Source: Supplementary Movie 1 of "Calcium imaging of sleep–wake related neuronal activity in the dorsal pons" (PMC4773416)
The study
The authors image calcium in genetically defined neurons in and near the laterodorsal tegmental nucleus of freely moving mice as they pass naturally through wakefulness, NREM and REM sleep, with brain state classified from EEG and EMG.

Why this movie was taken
It is an example session from a GAD2-IRES-Cre mouse, in which a Cre-dependent virus puts the calcium sensor GCaMP6s (brighter when calcium rises) in GABAergic neurons. Left: greyscale single-photon fluorescence through an implanted GRIN lens with a miniature head-mounted microscope; arrowheads 1 and 2 mark two example regions of interest (neuronal somas), and the word below names the current brain state. Right, drawn as the movie runs: EEG power spectrogram (1–20 Hz), EMG trace (muscle activity; bar 1 mV) and ΔF/F traces of ROI1 and ROI2 (bars 20%, 20 s). Grey shading indicates wakefulness. Image scale bar 50 µm. Playback is 5x real speed; sessions were acquired at 10–15 frames per second. No clock is printed.

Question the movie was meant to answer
Does calcium activity in these GABAergic neurons vary with brain state, and if so how?

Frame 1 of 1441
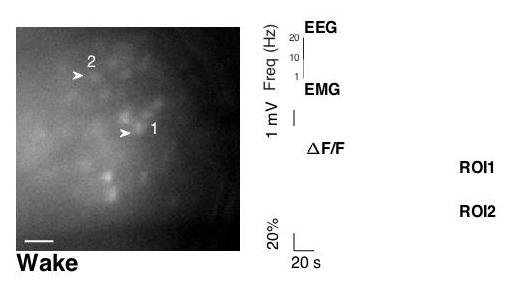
These are GABAergic neurons in and around the laterodorsal tegmental nucleus of the dorsal pons, where they lie among cholinergic and glutamatergic cells that also take part in arousal and REM control. When such a neuron fires, calcium enters through voltage-gated channels and binds GCaMP6s, so each soma's brightness is a smoothed readout of recent spiking, with a decay of a second or more. Their GABA inhibits target cells, but the population is mixed: work elsewhere in the brainstem has found some GABAergic cells most active in REM sleep and others that suppress it. The experiment asks whether these particular cells change their activity as the mouse passes naturally between wakefulness, NREM and REM sleep.

The mouse is now scored as awake. Around a dozen somas stand out modestly from a diffuse glow, probably neuropil and out-of-focus cells. Two neighbouring cells are the brightest, ROI1 is moderately visible and ROI2 barely so. Because resting brightness also depends on sensor expression and focal depth, this single image cannot say which neurons are firing more. EEG, EMG and ΔF/F have yet to be drawn, so the wake label rests on the authors' scoring, and this frame serves as the waking reference.

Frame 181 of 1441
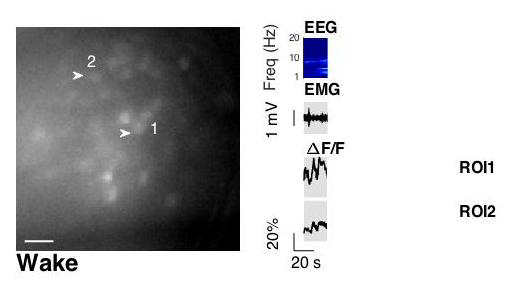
These GABAergic neurons are active during wakefulness, with calcium that rises and falls over seconds rather than holding steady. The ROI1 trace goes through repeated transients in about 24 s of recording, spanning roughly 30% ΔF/F, and is falling again at the end. The ROI2 trace swings less and drifts modestly upward. Each rise probably reflects a burst or speeding of spikes, which GCaMP6s smooths. The traces probably do not come from the arrowed somas: trace 1 follows the bright cell just beside arrowed cell 1 more closely, and trace 2 follows a cell far from arrowhead 2. ROI1 and ROI2 here mean the cells behind the traces. A diffuse glow, probably neuropil and out-of-focus cells, fluctuates under all the somas, but above it each keeps its own timing: ROI1 swells and then dims, arrowed cell 1 is bright from the start, and a few faint peripheral cells slowly become visible. The population is not firing as one unit.

The EEG and EMG now support the wake score: a narrow band near 8 Hz (theta) coincides with sustained muscle tone, whereas REM would pair theta with atonia. ROI1 is near a trough around the one large EMG burst and climbs afterwards, but one pairing cannot establish a link to movement. Power below about 5 Hz appears late, perhaps as the mouse becomes quieter, though it is still scored awake. Without sleep for comparison, state dependence remains untested.

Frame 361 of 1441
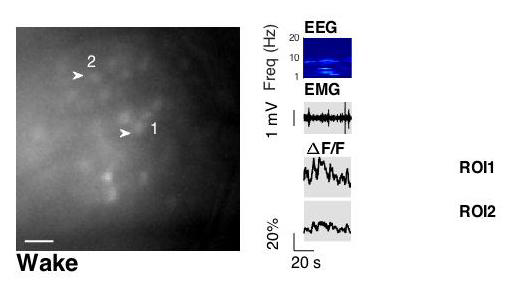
Both marked GABAergic neurons quieten over this second stretch of wakefulness, so their calcium varies widely without any scored change of state. ROI1's later transients are smaller and end near its early trough, and ROI2 loses its modest upward drift. Slower spiking, with GCaMP6s releasing calcium, is the likely cause; bleaching alone would not explain a rise followed by a return to starting levels.

A brief recovery interrupts the decline. After a very large, abrupt EMG deflection late in the interval, ROI1 and ROI2 rise together and several cells near ROI2 become clearer, then all fade within seconds. ROI1 also climbed after an EMG burst early in the interval, strengthening the hint that some of these cells respond to movement or arousal, although ROI1 also rises without such bursts and a shared brightening could include slight tissue motion.

The low-frequency EEG power fades rather than building, and theta weakens too, while muscle tone persists. The mouse has not entered NREM.

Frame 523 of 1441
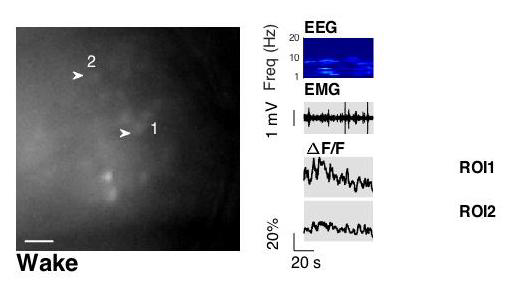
The GABAergic neurons keep quieting within wakefulness, though not in a smooth slide. Over about 22 s, ROI1 falls below its opening level, partly recovers as many somas and the diffuse glow brighten together, hovers through small transients, then sinks again. ROI2 makes brief, low rises around its baseline and also ends low. The sharpest event belongs to one cell: the soma at arrowhead 2, barely visible until now, flares to about four times its usual contrast within little more than a second, then fades over about 3 s. A burst of spikes in that cell is the likely cause. The ROI2 trace shows no matching peak, which strengthens the doubt that it was drawn from this soma.

The movement idea stays open. Two moderate swells of muscle activity, about 2 s each, coincide with the start of the main recovery and with the rise that includes the flare. A second very large EMG deflection, however, comes late, and both traces soon decline. By the end most somas have faded into the glow, while the two brightest keep their contrast, so bleaching or a change of focus is unlikely to explain the quieting.

Theta-range EEG power returns, broader than before, with weak lower-frequency power. Muscle activity persists through most of the interval but thins at the end, so this is still wakefulness, perhaps quieter.

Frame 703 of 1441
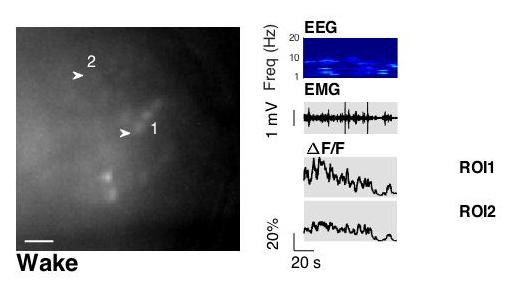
The GABAergic neurons now follow the mouse's vigour more clearly: they fall nearly silent as it becomes still, then reactivate briefly when muscle activity returns. Over the first half of about 24 s, EMG thins almost to a flat line and EEG power gathers below about 5 Hz, while ROI1 and ROI2 sink together to their lowest levels so far and level off. Arrowed cell 1 almost disappears into the glow. This looks like drowsiness, though the authors still score wakefulness.

A sustained EMG burst then accompanies a joint calcium rise, of about 12% ΔF/F in ROI1. Arrowed cell 1 responds most strongly, climbing several-fold above its surroundings, and several cells near arrowhead 2 become clearer. The traces fall back as the muscle quietens, but arrowed cell 1 and the short row of somas beside it stay more visible than before the burst. Common arousal-related input probably drives both the muscle and these cells. The two brightest somas hardly change their contrast through the drop and rebound, which argues against bleaching, tissue movement or a change in illumination as the main cause. Within this stretch, sustained muscle activity is a better correlate than the earlier isolated EMG spikes.

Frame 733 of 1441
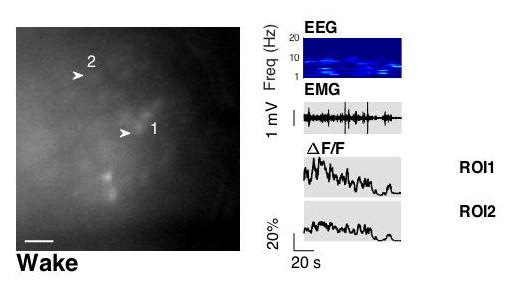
The marked GABAergic neurons stay quiet while the mouse is still, extending the pairing of low activity with low muscle tone by about 4 s. ROI1 and ROI2 run almost flat near their lowest levels, without the small transients seen throughout earlier wakefulness. Calcium has probably settled close to resting level as excitatory, arousal-related drive to these cells falls away, though sparse single spikes could go undetected with one-photon imaging. The somas near ROI1 and the two brightest cells remain visible with little change, so visibility alone does not mean they are firing.

The EMG is nearly a flat line, and EEG power sits in a narrow band around 5–6 Hz, slower than the theta of active waking, with the lower-frequency power of the preceding seconds not continuing. This fits quiet, possibly drowsy wakefulness. The authors still score wake, so the cells have quietened before any scored sleep; whether NREM keeps them silent remains to be seen.

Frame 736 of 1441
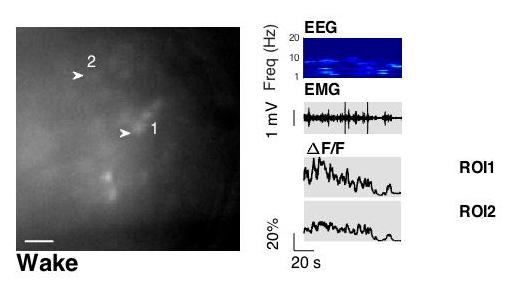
The GABAergic population begins to reactivate within 0.4 s. The diffuse glow brightens across the whole field, and arrowed cell 1 rises above it by about a third, while the cells around arrowhead 2 brighten mostly with the glow. The two brightest somas neither shift nor gain contrast, which makes sideways tissue movement or brighter illumination unlikely; a small focal change is harder to exclude. Calcium entering the neurites of many cells during a few spikes is a likely source of the glow. In striatal cholinergic interneurons imaged with similar head-mounted microscopes, such glow reflects the network's collective spiking and slightly precedes the somatic signal (PMC6338468).

Both ΔF/F traces still end flat, but they advance in steps of about a second and cannot yet show so short a change. The EMG line is only just starting to thicken at its leading edge, so calcium and muscle cannot be put in order. The slow theta-range EEG band shows no clear change in a window this short, and the mouse is still scored awake.

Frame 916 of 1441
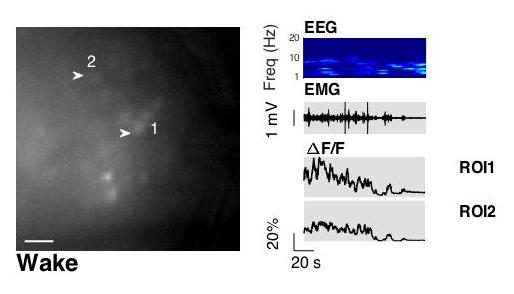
The GABAergic neurons respond once more to a brief return of muscle activity, then fall nearly silent as the mouse moves toward sleep. The field-wide brightening of the last note is the start of this event: a small EMG burst develops with it, and ROI1 and ROI2 make low rises of only a few per cent ΔF/F. These are weaker than the rises with the longer burst before, so both cells probably added only a few spikes. Arrowed cell 1 again rises above the glow and then settles slightly brighter than it was between the two bursts.

For most of the following 20 s, EMG stays almost flat and both traces run level, ROI1 slightly above its earlier minimum. EEG power meanwhile strengthens and spreads below about 7 Hz, including the delta range, as cortical activity probably becomes more synchronised. The mouse is still scored awake, but this looks like a transition toward NREM, with these cells already quiet before it.

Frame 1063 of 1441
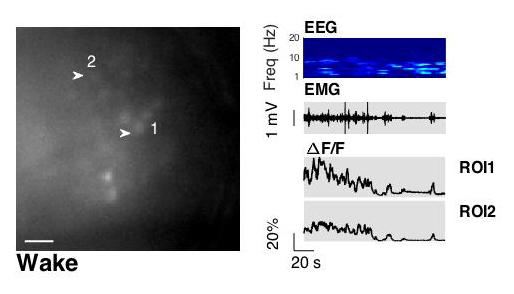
The GABAergic neurons break their silence once in about 20 s, during a brief arousal-like event, then fall silent again. After a few seconds of stillness, a short EMG burst begins and both ROIs rise almost together, ROI1 by roughly 10% ΔF/F and ROI2 by about 6%. Arrowed cell 1, its bright neighbour and many otherwise faint cells near arrowhead 2 rise above the glow at once, so much of the visible population probably receives a common arousal- or movement-related drive. The rest of the row brightens little beyond the glow. The somas stay in place and the brightest one keeps its contrast, so sideways motion or a focal shift is an unlikely cause.

Calcium falls as the muscle quietens, and ROI1 settles slightly below its level before the burst. This third burst-paired rise since the muscles first quietened strengthens the link to muscle activity, but near-simultaneous onsets cannot show which leads.

EEG power below about 8 Hz stays strong in bands near 4 and 7 Hz with flat EMG before and after the burst, so sleep pressure seems to persist, but the mouse is still scored awake.

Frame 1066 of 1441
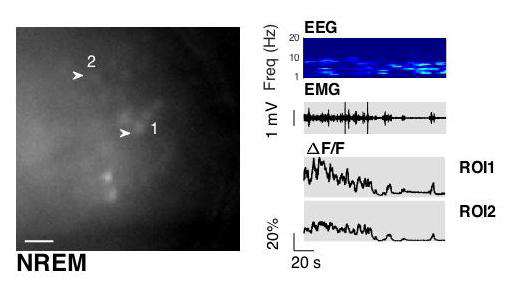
The mouse is now scored as entering NREM sleep, and the GABAergic neurons do not visibly change at the boundary. In under half a second, ROI1 and ROI2 stay flat near their lowest levels, and the row beside ROI1 and the two brightest somas look the same. EMG remains nearly flat and EEG power is still concentrated below about 8 Hz. The label therefore marks where the authors' scoring changes, not an abrupt event in these cells.

The larger fall in calcium came about 70 s earlier, when muscle activity first dropped, and was broken only by brief burst-paired rises. The drive to these neurons probably fades as arousal wanes, before cortical activity meets the criteria for NREM. Loss of excitatory input or increased inhibition from sleep-promoting circuits could both explain this, and the movie cannot separate them. Whether the cells stay quiet through NREM needs a longer stretch.

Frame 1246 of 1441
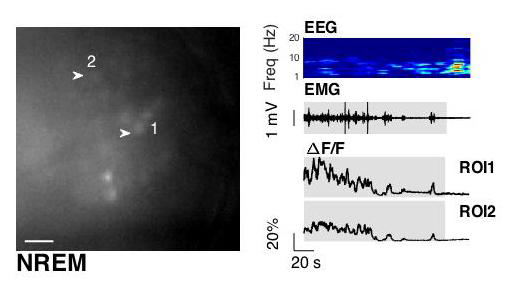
The GABAergic neurons stay nearly silent through about 24 s of NREM sleep, the first sustained test of that state in this movie. ROI1 runs along its floor with only small ripples, far below its waking transients, and ROI2 is almost flat, with at most a rise of about 1% ΔF/F in the first 10 s. No muscle burst interrupts the flat EMG, and neither cell shows a joint rise like those paired with earlier bursts. Arrowed cell 1 is also steady, though still clearer than at its faintest during drowsy waking, so NREM is not its quietest moment here.

The cortex, by contrast, changes strongly. EEG power surges at roughly 3–8 Hz, peaks about 12 s after NREM onset with faint power extending above 10 Hz, then subsides while the label remains NREM. This probably reflects more synchronised thalamocortical firing, perhaps including spindles. The cells do not follow the surge, so they seem to track arousal rather than the strength of cortical synchrony. Reduced arousal-related excitation probably keeps them quiet, though active inhibition remains possible. The two brightest somas still glow steadily, so high baseline fluorescence need not mean firing.

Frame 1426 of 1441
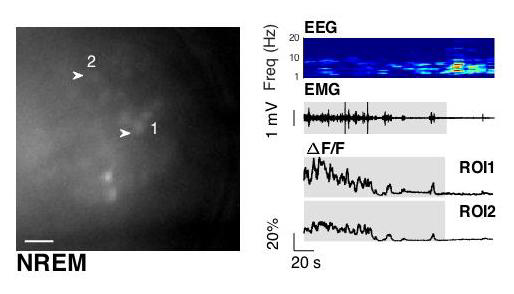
The GABAergic neurons remain nearly silent through another 24 s or so of NREM sleep, with one weak exception. About halfway through, a brief muscle twitch breaks the flat EMG. The diffuse glow brightens slightly across the field and stays raised for roughly 8 s; ROI1 makes a small bump of only a few per cent ΔF/F and ROI2 rises by about 1%. No soma clearly stands out further from its surroundings, so the response is mostly shared, perhaps a few extra spikes spread over many cells and their processes during a micro-arousal. EEG power below about 7 Hz thins over the 5 s or so after the twitch before partly returning, which fits a brief lightening of sleep. A small tissue movement at the twitch itself is possible but would not easily last that long. The mouse stays scored in NREM.

The small response fits the earlier burst-paired rises in waking, as if residual arousal drive can still reach these cells. For these two neurons, activity is high in active waking and low in drowsiness and NREM, matching the study's report that most GABAergic neurons here are wake-maximal. No REM sleep has occurred in this movie, so it cannot show how they behave then.

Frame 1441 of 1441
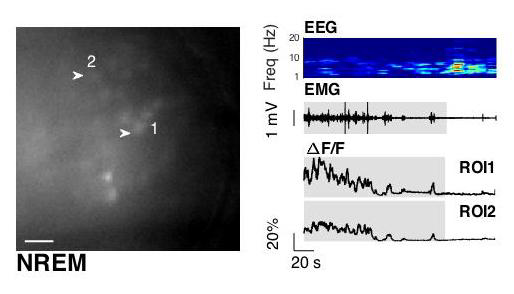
The GABAergic neurons stay near their NREM floor for about the first second of this last 2 s, then the whole field brightens slightly as a small muscle twitch breaks the flat EMG. ROI1's trace ticks up by a few per cent ΔF/F and ROI2 stays almost level, but the diffuse glow rises under all the somas and none gains contrast against it, so this is a shared change rather than a response of ROI1 alone. A few spikes across many cells during a micro-arousal could explain it, as with the twitch about 12 s earlier, but the recording stops before any GCaMP6s decay can be seen, so a tissue jolt cannot be excluded. The mouse is still scored NREM, and EEG power remains below about 7 Hz.

For these two cells the movie answers the question in part: calcium is high and variable in active waking, falls as the muscles quieten before scored sleep, and stays low through NREM. One wake-to-sleep passage cannot separate brain state from movement or establish whether these cells promote waking, and REM was not sampled.

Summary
GABAergic neurons in and near the laterodorsal tegmental nucleus receive drive that varies with arousal; GCaMP6s turns their spiking into slow brightness changes. Times are estimated from the 20 s bar. From 0 to about 66 s the mouse was awake with sustained muscle tone. ROI1 fluctuated over roughly 30% ΔF/F and ROI2 less, both on an uneven decline, and at about 61 s the soma at arrowhead 2 flared alone. From about 66 to 76 s muscle tone fell, and both traces dropped to near their floor while the mouse was still scored awake. Muscle bursts near 85, 99 and 128 s each came with a brief joint rise, and many other somas brightened too in the first and third. NREM was scored at about 142 s with no change in the cells. EEG power surged near 153 s without a matching calcium response. Only small rises, carried mainly by the diffuse glow, accompanied twitches near 179 s and at the end, about 192 s. Fading arousal-related excitation probably explains the silence, though added inhibition is possible.

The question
The movie answers it partly. Calcium in both traced neurons was high and variable in active wakefulness and low in NREM, as the traces by frame 523 and those from 1066 to 1441 show; the arrowed somas show the same broad pattern. The fall, however, came during scored wakefulness (from just before frame 523 to about 577), and frame 1066 shows no step at the NREM boundary. After the first minute or so, activity therefore followed vigour or muscle tone more closely than the state label; within active waking the size of the EMG did not reliably predict calcium. One wake-to-NREM passage cannot separate state from movement. Bleaching or focus is an unlikely main cause, because the two brightest somas kept nearly the same contrast throughout. The traces match other somas better than the arrowed ones, so they should not be read as those cells. REM never occurred, so this movie cannot test it. The study's report that most GABAergic neurons here are wake-maximal fits these two cells, but two cells cannot establish that.

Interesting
First, the cells quietened about 70 s before scored NREM, and arrowed cell 1 was fainter then than later in NREM. They may register falling arousal before sleep is established. I am confident of the order here, but not that it is general. Aligning many sleep onsets, with pupil and movement recorded, would test it.

Second, ROI1 and ROI2 rose together with muscle bursts in drowsiness, yet not reliably with the largest isolated EMG deflections. Shared arousal input could drive both cells and muscle, whereas the isolated deflections might be artefacts. In the nearby periaqueductal grey, GABAergic neurons fire preferentially during locomotor behaviours in waking (PMC5783937). The pairing is fairly secure, its cause uncertain. Faster imaging with an accelerometer and a calcium-insensitive reference signal would resolve timing and tissue motion; silencing candidate inputs would test their source.

Third, a diffuse glow rose and fell with every event, while two somas stayed bright and added almost nothing of their own. The glow could be calcium in the neurites of many cells, as in striatal cholinergic interneurons (PMC6338468), or light from cells out of focus; it makes separate cells look more alike than they are. The two steady somas probably hold more sensor and fire little, or fire steadily in every state; I favour the former, with low confidence. Two-photon imaging or soma-targeted sensors, with spikes recorded from the steady cells, would distinguish these.

